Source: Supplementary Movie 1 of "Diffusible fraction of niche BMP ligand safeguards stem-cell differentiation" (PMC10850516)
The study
Male germline stem cells sit around a cluster of niche cells (the hub) at the testis tip; their daughters move away and differentiate. The authors ask what the BMP ligand Dpp does to germ cells outside the niche, using ligand trapping and knock-down of pathway components such as the receptor Tkv.

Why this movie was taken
It is one of two representative long-term recordings of dissected, cultured testes (it corresponds to Figure S4A), made to follow germ cells with or without tkv RNAi driven by bamGal4 in differentiating germ cells. The available text does not say which genotype this movie shows. The single grey channel is taken to be Vasa-mCherry, which labels germ cells. Confocal stacks (11 planes, 2 µm apart) were taken every 10 min; whether a single plane or a projection is shown is not stated. The printed clock runs from 0 to 990 min. The legend gives a 10 µm scale bar, but none is evident in the first and last frames.

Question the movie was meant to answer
How do germ cells at the testis tip divide and change position relative to the niche over about 16 hours?

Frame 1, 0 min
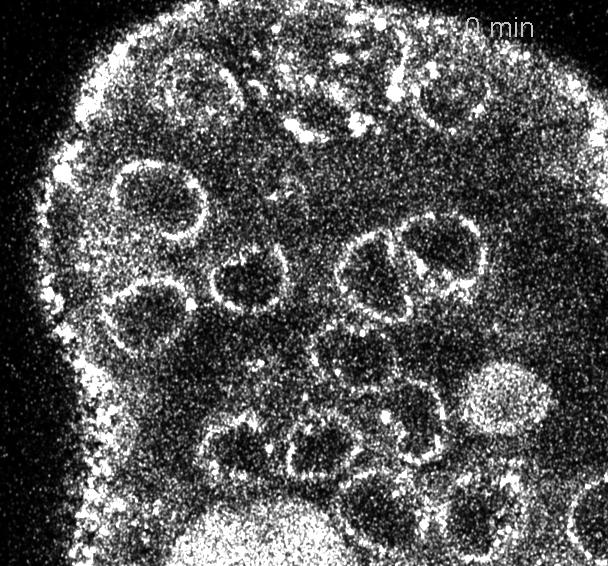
The *Drosophila* testis tip works as a stem cell production line. Somatic hub cells at the apex send short-range signals, including Dpp and the JAK-STAT ligand Upd, that maintain the attached germline stem cells. Each stem cell normally divides to leave one daughter at the hub and one displaced as a gonialblast. Wrapped by somatic cyst cells, the gonialblast divides four times with incomplete cytokinesis, giving a 16-cell cyst joined by cytoplasmic bridges. In other work, spermatogonia can also break apart and return to the niche. The experiment asks whether Dpp acting through Tkv on germ cells beyond the hub influences these fates; this movie's genotype is not given.

At the start, most germ cells in view appear to be in interphase: Vasa collects in perinuclear nuage, outlining intact round nuclei as beaded rings around dark interiors. The hub, which lacks a marker, probably lies in the granular area at the apex between two flanking germ cell nuclei, which would make those stem cell candidates. Nuclei grouped farther away are probably spermatogonia, although cyst membership cannot be read. Two bodies, one nucleus-sized and one much larger, are filled with signal instead of ringed; they may be dying germ cells or cysts, but a single frame cannot establish that.

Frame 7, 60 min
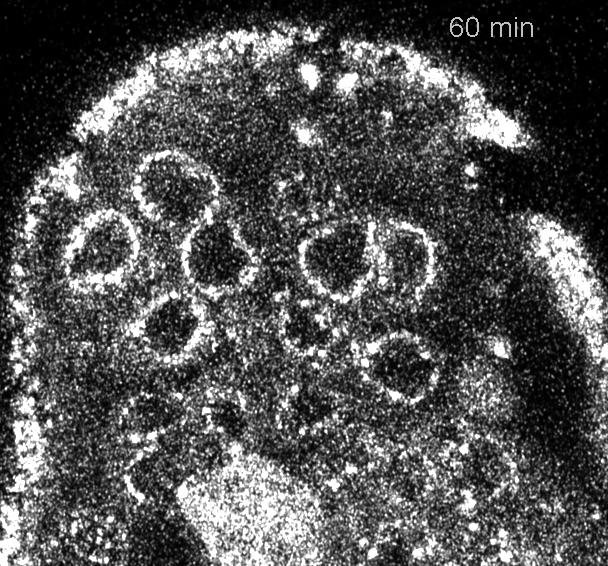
The germ cells mostly stay in interphase while the optical section slides through the testis tip and loses the presumed hub. The granular cluster that probably marks the hub thins to a few grains by 50-60 min. The two stem cell candidates flanking it disappear over the same time, one early and the other after about 40 min, while another nucleus comes into view just below. Niche and neighbours fade together, so these changes do not show loss of stem cells or movement toward the niche.

Vasa nuage still encircles most nuclei, and one adjoining pair beyond the presumed hub stays together for the whole hour. Such persistence would fit sister spermatogonia held in one cyst, though contact alone does not prove a bridge. No nucleus can be followed through loss of its ring into two daughters.

The smaller Vasa-filled body fades while the large one stays bright and becomes more angular. Breakdown of a dying germ cell could explain the fading, but so could leaving the focal plane. A gap also appears in the outer layer, probably the testis sheath, perhaps a dissection tear turning into view.

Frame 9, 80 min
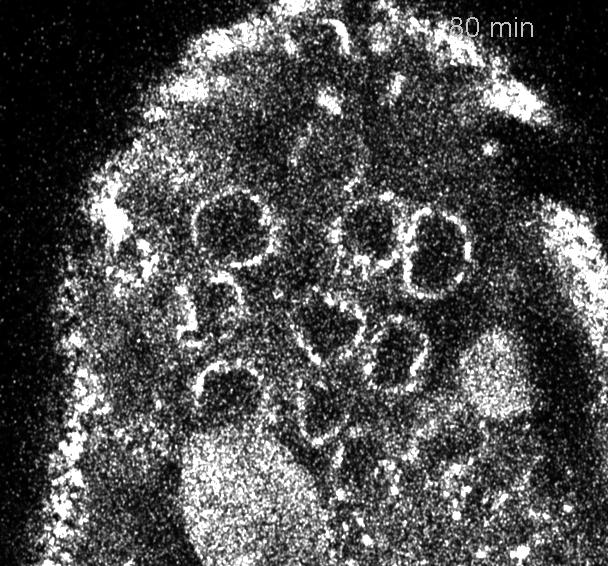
The testis tip moves and deforms as a tissue, and this accounts for most of the apparent germ cell rearrangement. The shift comes mainly in the last 10 min. The flank opposite the sheath gap moves inward farther than the gapped side, so the tip is turning or being squeezed, perhaps by sheath muscle or by settling in culture.

Near that flank, one germ cell's Vasa ring breaks into beads across the nucleus before the local group changes. Nuage dispersing at mitosis could do this, but a section grazing the nuclear surface is likelier, as no daughter pair follows. The adjoining pair beyond the presumed hub probably persists, now cut at a different level. A short Vasa arc at the apex may be a stem cell candidate re-entering view.

The smaller Vasa-filled body brightens again in about the same place, so its earlier fading was probably a focus change rather than breakdown. Whether it is dying remains open.

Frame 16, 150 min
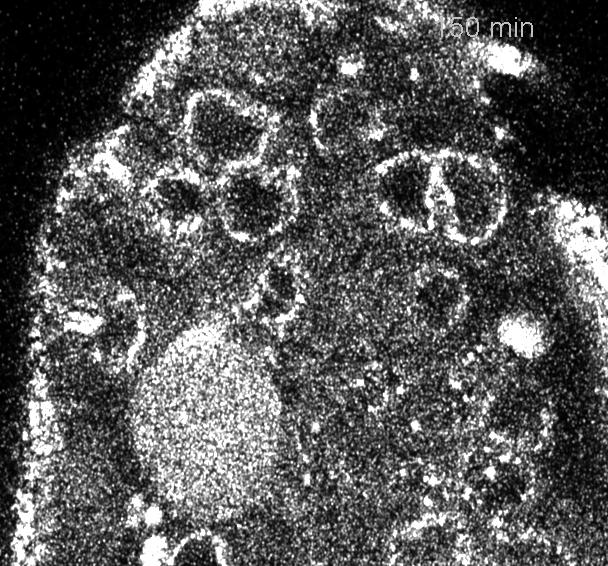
The smaller Vasa-filled body is a possible dying germ cell or small cyst, but its apparent collapse is weak evidence. It becomes compact, then rounds up and brightens by 110 min with little change in size. From 110 to 150 min its outline shrinks to about a third of its area while its brightness hardly changes. Condensing cytoplasm, perhaps inside an engulfing cyst cell, should grow brighter as it shrinks, although the signal is close to its ceiling; a section sliding off a rounded body would look just like this. The large filled body rounds up without a similar collapse, so its fate is still unclear. The intensely bright lobed clump entering view beside it could be older cell remains.

The adjoining pair beyond the presumed hub stays together, strengthening the case for linked sisters. Nearer the large body, several Vasa rings give way to scattered beads from about 120 to 140 min. Synchronous mitosis within a cyst could do this, but so could grazing sections, and no daughter sets can be traced.

Two rings appear nearer the apex only in the last 10 min, as the whole tip shifts, so they do not demonstrate migration toward the niche.

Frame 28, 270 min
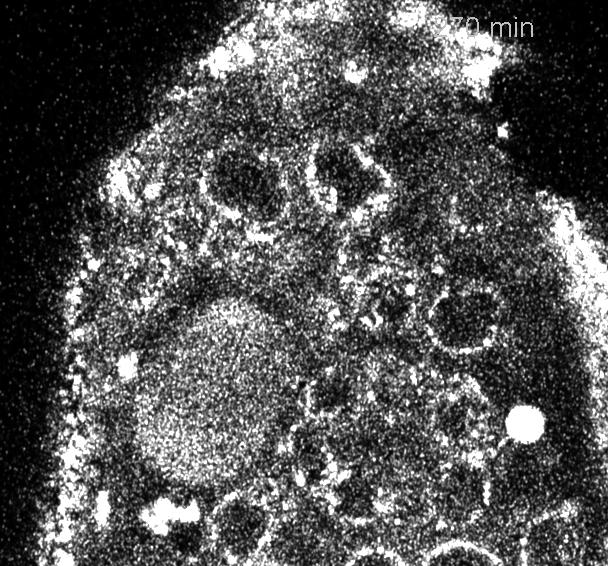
The large Vasa-filled body is probably a dying germ cell or cyst whose signal slowly declines. It rounds up and dims steadily to about two-thirds of its 150 min level by 270 min, while the surrounding tissue does not dim and Vasa rings on neighbouring nuclei remain sharp, so bleaching alone is unlikely. From 240 min one side is often brighter than the other, as if the section passes between a dimmer and a brighter layer. In other work, cyst cells engulf dying spermatogonia and degrade them in acidified compartments (PMC9205596). Loss of Vasa-mCherry could fit that, but a slowly shifting section could produce the same decline.

The smaller body needs correcting: at 200-220 min a faint, diffuse mass and an intensely bright sphere lie side by side, so its changes may have mixed two objects. The compact sphere, seen again at 270 min, is probably older cell remains.

Beside the large body, nuage beads form a rosette around a pale common centre at 260 min, probably one cyst of linked spermatogonia. Only one nucleus of the adjoining pair is evident by 170 min, which shows neither separation nor death. Rings near the apex come and go, and neither division nor return to the niche can be traced.

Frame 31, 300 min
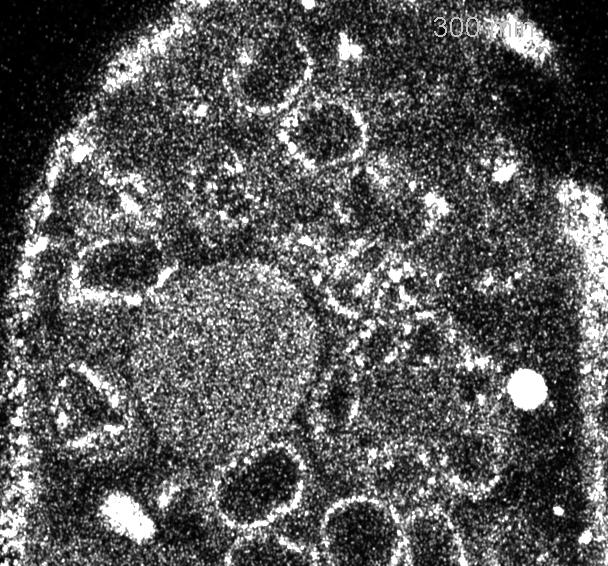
The large Vasa-filled body stays intact, so if it is a dying germ cell or cyst, its breakdown is slow. One side is still brighter at 290 min; by 300 min it looks broader, slightly dimmer and evenly filled, with no internal nuclear rings. Swelling could dilute Vasa-mCherry this way, but a different optical section is also possible.

Beside it, the rosette of probable spermatogonia keeps its place. Small nuclei and scattered nuage beads still lie around a plain common centre whose signal does not change.

Neighbouring living germ cells fit closely around the large body. One nucleus on its apical side is round at 290 min and flattened toward it at 300 min, while another on the opposite side becomes elongated by 280 min. Crowding probably deforms these nuclei as the tip shifts.

Of the two nuclei nearer the apex, one keeps its ring, while the other becomes scattered nuage beads, from either mitosis or a grazing section. A new ring closer to the apex and another by the sheath appear only in the last 10 min, when the whole tip moves, so neither shows division or return to the niche.

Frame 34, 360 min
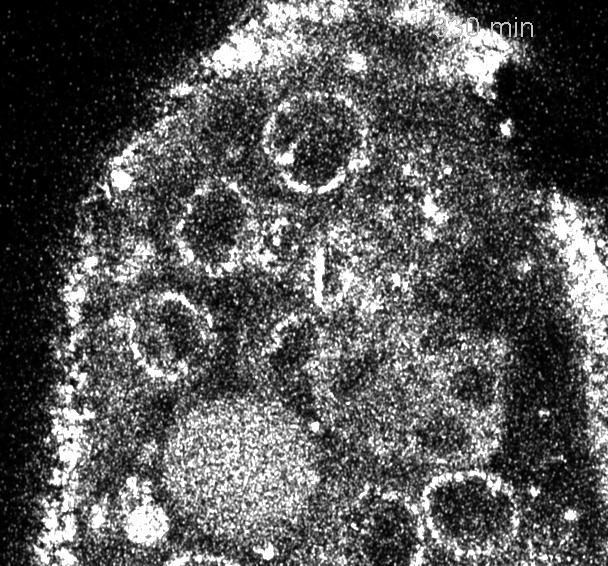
A germ cell group beside the large body, probably the single cyst seen as a rosette, is losing its nuage while Vasa-mCherry builds up in its cytoplasm. Its beads become sparse after 300 min, and by 330 min diffuse cytoplasmic signal, about half as strong again as at 300 min, surrounds faint dark nuclei, while neighbouring rings stay sharp. The rise continues through several frames in the same place, which favours a change in one cyst, although another cyst entering the section is possible. Shared mitosis or early cyst death could release nuage in this way.

The large Vasa-filled body is at its dimmest at 320 min, then looks smaller and much brighter by 330 min. A change this abrupt comes from a new section, so its earlier dimming was at least partly sectioning, weakening my suggestion of swelling or breakdown.

The testis tip rocks back and forth between frames, carrying its germ cells with it. The narrowed outline seen at 310 min partly relaxes by 320 min and then returns. Sheath muscle contraction is a plausible cause, though drift is possible. Three Vasa-ringed nuclei on the apical side recur in similar positions in the two narrowed states, so there is no evidence of division or return to the niche.

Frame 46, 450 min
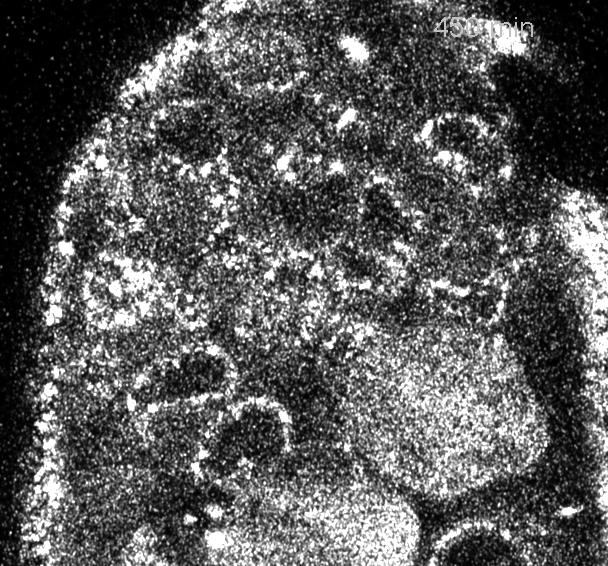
A second germ cell cyst is probably dying beside the first body. The group whose nuage had dispersed at 330 min loses its remaining dark nuclei over about the next 20-40 min, while its Vasa-mCherry goes on rising, to nearly twice the 300 min level by 360 min. It then persists to 450 min as an evenly filled, sharply bordered body. Mitosis should have restored nuclear rings by now, so I favour cyst death over the shared division suggested earlier. The nuclei blur together rather than dying singly, consistent with other work in which all spermatogonia of a damaged cyst die together (PMC5577909). Nuclear envelopes, and perhaps the membranes between cells, probably fail, mixing Vasa-mCherry throughout. Neither body has visibly fragmented.

An intensely bright mass shows briefly just basal to the first body at 360-380 min, so brighter material lies close to it. The first body itself is dim at 400 min and bright on one side by 430 min, again as a shifting section would give.

Neighbouring germ cells keep sharp nuage, so death remains local. Two ringed nuclei along the intact flank stay adjacent from 370 min and flatten together by 450 min, perhaps as cyst sisters under compression. The second nucleus appears without a visible mitosis, so division is not established, and neither is return to the niche.

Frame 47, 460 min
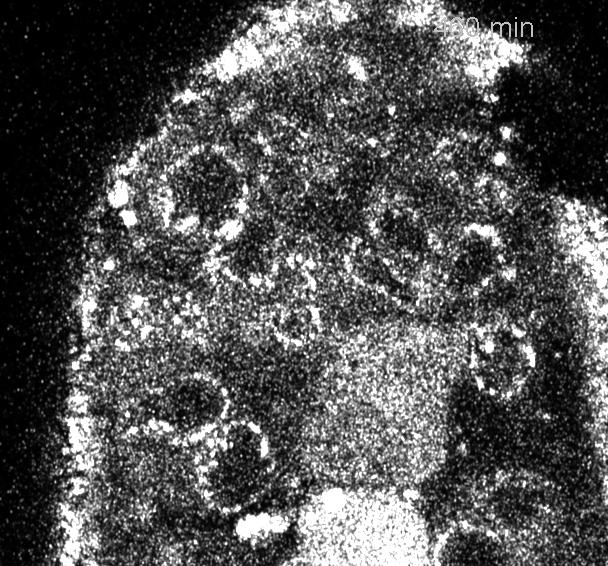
The whole testis tip shifts again, carrying its germ cells away from the apical edge of the view while the intact flank moves inward. A nucleus near that flank keeps coarse nuage clumps along its basal side and now shows a rounder, clearer ring, probably because it is cut nearer its middle. Other rings sharpen around the second dying cyst, but 10 min of shared movement and refocusing explains them better than division or travel relative to the niche.

The adjacent pair on the intact flank stays together, but its nuclei are now rounder or elongated along the testis. The flattening at 450 min was therefore transient, from reversible squeezing or the section angle.

The second dying cyst remains evenly filled but looks narrower, and a much brighter, compact body now lies directly basal to it. This may be the first body cut at a brighter level, or the bright mass glimpsed beneath that body at 360-380 min. A change within 10 min reflects a new section rather than biology, so I call it the basal body and leave its identity open. The sharp border between it and the second cyst suggests that their contents stay separate.

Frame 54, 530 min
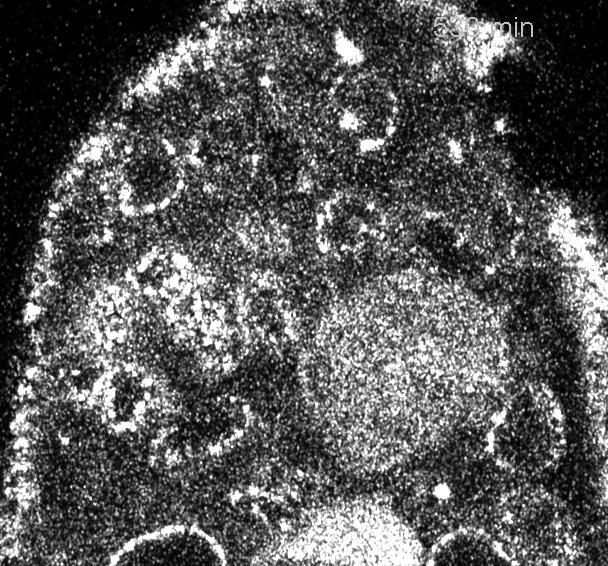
The second dying cyst rounds up, the clearest progressive change in this interval. Its Vasa-filled body is angular and wedge-like until 470 min, broadens by 480 min, and is nearly spherical from about 500 min, staying large and evenly filled to 530 min. It is no wider than at 450 min, so the broadening is mostly recovery from the narrow section at 460-470 min and not evidence of swelling. The rounding could mean that a collapsed cyst is relaxing into one fluid-like mass, perhaps as its cytoskeleton fails, though section angle may contribute.

The bright basal body stays whole and, from 480 min, shows one Vasa-poor compartment inside its saturated cytoplasm. This could be a surviving nucleus or a vacuole.

Near the intact flank, a group of germ cells gains dense Vasa granules. Small, thick rings are visible at 510-520 min, but by 530 min some have given way to scattered beads. Mitosis or early death is possible, as is a grazing section. No daughters are traceable, and the ring now near the apex does not establish return to the niche.

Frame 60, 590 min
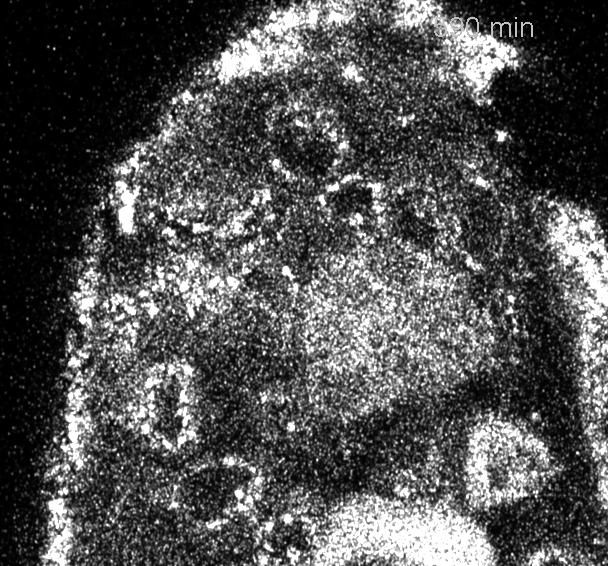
A germ cell cyst near the intact flank is alive: its scattered nuage resolves into several closely packed, thick Vasa rings from 540 to 580 min, which rules out the early death I had allowed. The small, crowded, strongly Vasa-positive nuclei probably belong to linked spermatogonia. Grazing sections probably made the beads at 530 min, because rings also lay there at 510-520 min and some blur into beads again at 590 min as the whole tip shifts. A mitosis falling between frames cannot be excluded, since no nucleus can be followed through division.

A third, smaller Vasa-filled body appears basal to the second dying cyst at 560 min. It is probably a separate germ cell or small cyst entering the section, because the ringed nucleus seen there earlier seems to be displaced apically beside it. Its bright, angular cytoplasm and dim centre suggest condensation and possible death. It lies beside the larger, brighter basal body, which stays in view throughout.

The second dying cyst stays unfragmented, but its border softens at 590 min; one frame cannot show that clearance has begun.

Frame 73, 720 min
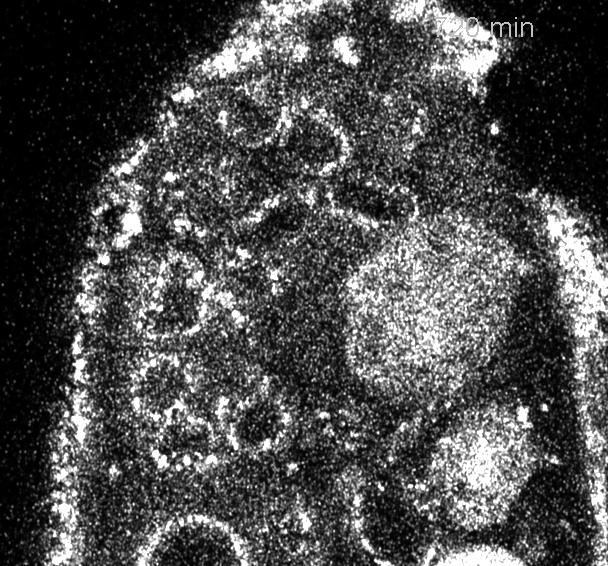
The third Vasa-filled body is probably dying along the same course as the second cyst. Its cytoplasm stays wedge-shaped until 670 min, with a dim centre still faintly visible at 660 min. It then broadens by 680 min, and by 700-720 min it is round and brightest in the middle. The dim centre was probably a nucleus, so filling would fit nuclear envelope failure, with rounding as the cell or cyst loses cortical tension, though a shifting section could contribute. The bright basal body, with its single Vasa-poor compartment clear at 600 min, slides out at the basal edge of the view by about 670 min, and a bright edge returns there at 720 min.

The second dying cyst regains a sharp border by 610 min and stays whole, so its softening at 590 min was not the start of clearance. Living nuclei on its apical side flatten by 720 min, probably from crowding.

Along the intact flank, germ cells keep their Vasa nuage. One large nucleus shows a wide ring at 640 min, a smaller one at 650 min and a disc of beads at 660 min, as expected when a section slides off a sphere. The two small adjoining rings at 670-680 min resemble a pair already there at 610-630 min, so they are probably not its daughters. Return to the niche remains unproven.

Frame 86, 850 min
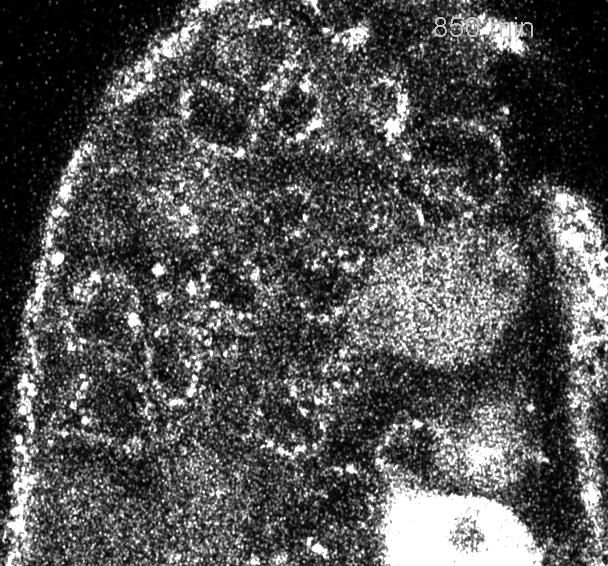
The bright basal body returns to view and still looks like a dying germ cell or small cyst. Its edge was visible at 720 min; by 740 min saturated Vasa-mCherry fills it around one dark compartment. The single compartment and its place below the third body match the body that slid out of view near 670 min, so this is probably the same one and not a new death, although it could not be followed through the gap. It turns from domed to angular by 790-800 min, and the compartment, probably a remaining nucleus, looks smaller and greyer by 850 min. Condensed cytoplasm would explain this, though drift may alter its shape.

The third body shows a dim centre again at 810 min, so its filling by 720 min was probably sectioning, not proof of nuclear envelope failure. The second dying cyst looks much smaller at 830 min but is large again by 850 min, so clearance is still not shown.

Most living nuclei keep their nuage, and those flattened against that cyst give way to rounder ones by 780 min. From 830 min a broad area of diffuse cytoplasmic Vasa shows basally near the intact flank, with a dark nucleus that lacks a clear ring. It resembles the second cyst early in its change but may be a different germ cell stage. The tip broadens late as the intact flank moves outward, carrying germ cells along; neither division nor return to the niche can be traced.

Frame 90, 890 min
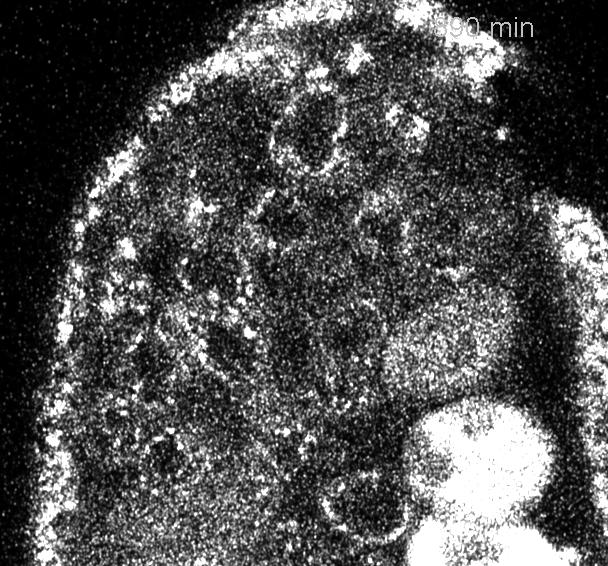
The third dying germ cell or small cyst is now revealed as a large, round mass of probably condensed cytoplasm, like the basal body beside it. Vasa-mCherry jumps to near saturation at 860 min with a small globule alongside, looks patchy and smaller at 870 min, then fills a sphere by 880-890 min. Such swings within 10 min mean sectioning contributes, so its earlier dimness said little about its stage. Dim pockets now sit at its edge; they could be remnant nuclei of several linked cells, or vacuoles. The globule could be a bleb, but it is not followed as a separate fragment. The second cyst stays whole and dimmer, its size still fluctuating.

The diffuse Vasa-rich area near the intact flank is strongest at 880 min, still without filling into a sharp body.

The tip rocks again, and at 870 min the intact flank is serrated, as it also was at 220 and 370 min, so tissue probably moved during each of these scans. Recurrent fast motion favours sheath muscle contraction over slow drift. A nuage-ringed nucleus recurs near the apex, probably one interphase germ cell, with no traceable division or return to the niche.

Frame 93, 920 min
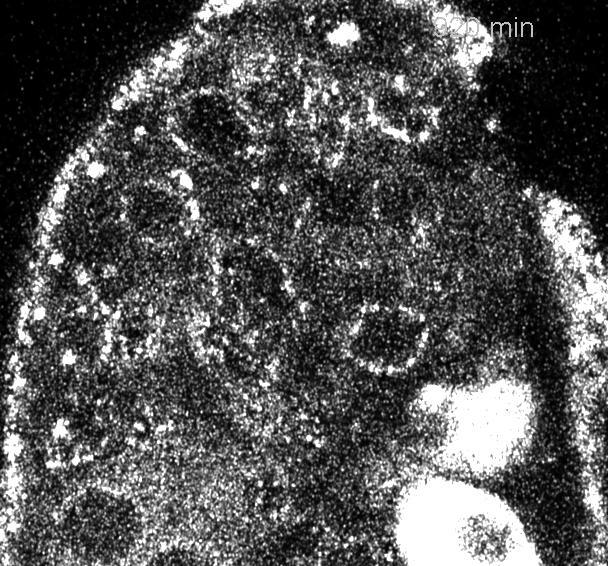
The basal dying germ cell or small cyst still holds a sharply bounded Vasa-poor compartment, probably a nucleus, while saturated Vasa-mCherry fills the cytoplasm around it. Its clear oval centre at 910-920 min corrects my reading that this compartment was shrinking and greying by 850 min; a different section probably explains that. A large vacuole remains possible.

The second dying cyst becomes fainter and patchier at 900 min and is hardly recognisable by 910 min. Final breakdown or engulfment could do this, but it vanished partly and returned before, so departure from the section is likelier. The third body stays round until 910 min, then appears smaller and lobed with a globule beside it, as at 860 min; this recurrence makes progressive fragmentation doubtful.

Living germ cells remain pliable: a ringed nucleus beside these bodies is flattened at 910 min and round at 920 min as the tip broadens, then partly relaxes. Two neighbouring rings near the apex deform and one breaks into beads, without traceable division or return to the niche.

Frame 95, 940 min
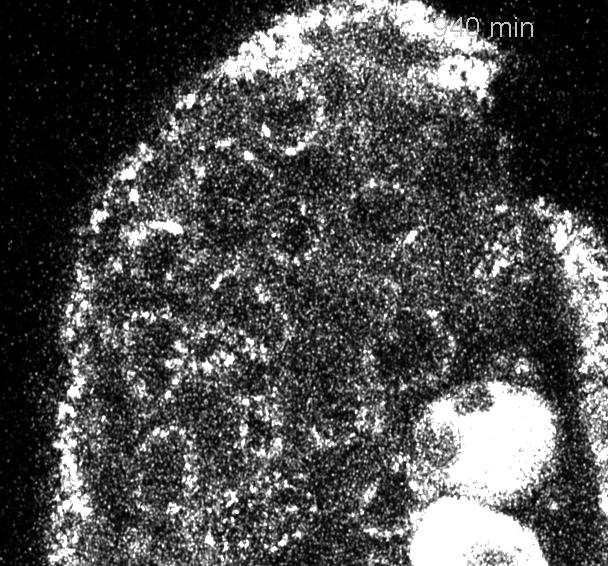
The third dying germ cell or small cyst remains a single mass and shows no sign of breaking up. By 930 min it is round again, and by 940 min two Vasa-poor compartments stand out sharply at its margin, one apical and one facing the testis interior. The "globule" I suggested might be a bleb now looks like the wedge of Vasa-rich cytoplasm between them, so the lobed outline at 920 min probably came from cutting through these pockets. They could be shrunken nuclei of two linked cells dying together, since both are smaller than living nuclei nearby, but vacuoles would look similar. The basal body keeps its own compartment and saturated cytoplasm.

The tip narrows as the intact flank moves inward, carrying germ cells with it. Two adjoining nuage rings near that flank are clear at 930 min, then partly blur at 940 min while beads persist along their shared border. They may be cyst sisters, but neither division nor return to the niche can be traced.

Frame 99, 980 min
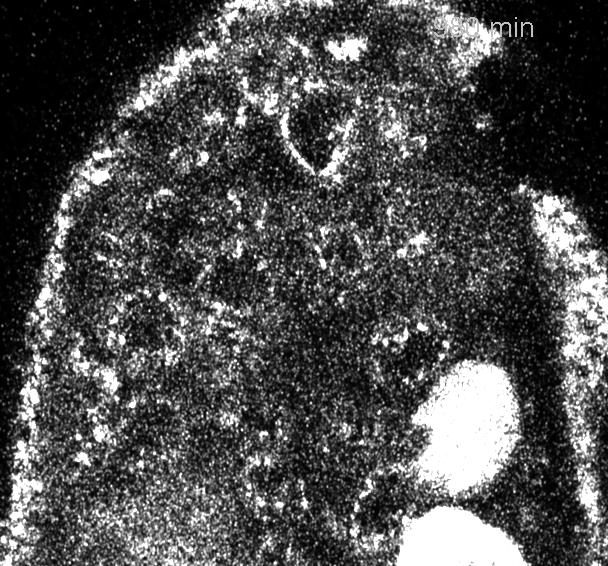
The third dying germ cell or small cyst stays whole and densely Vasa-filled, but its pockets look less like nuclei. Only one is obvious by 950 min. At 960 min it opens toward the testis interior, by 970 min it is faintly rimmed, and at 980 min it is an unrimmed notch as grey as the surrounding tissue. This weakens my suggestion of two shrunken nuclei from linked cells; folds in the dying mass, or a neighbouring cell, perhaps an engulfing cyst cell, indenting it, now seem as likely. The body also looks narrower, but varying sections prevent reading that as shrinkage or clearance.

Living germ cells keep their nuage. Several adjoining rings along the intact flank at 950 min probably belong to one cyst, but their number varies as the tip shifts. A nucleus near the apex is round at 950 min, lost from view, then a ring there is teardrop-shaped at 980 min as the tip broadens. Squeezing could deform it, though it may be another nucleus. Neither division nor return to the niche can be traced.

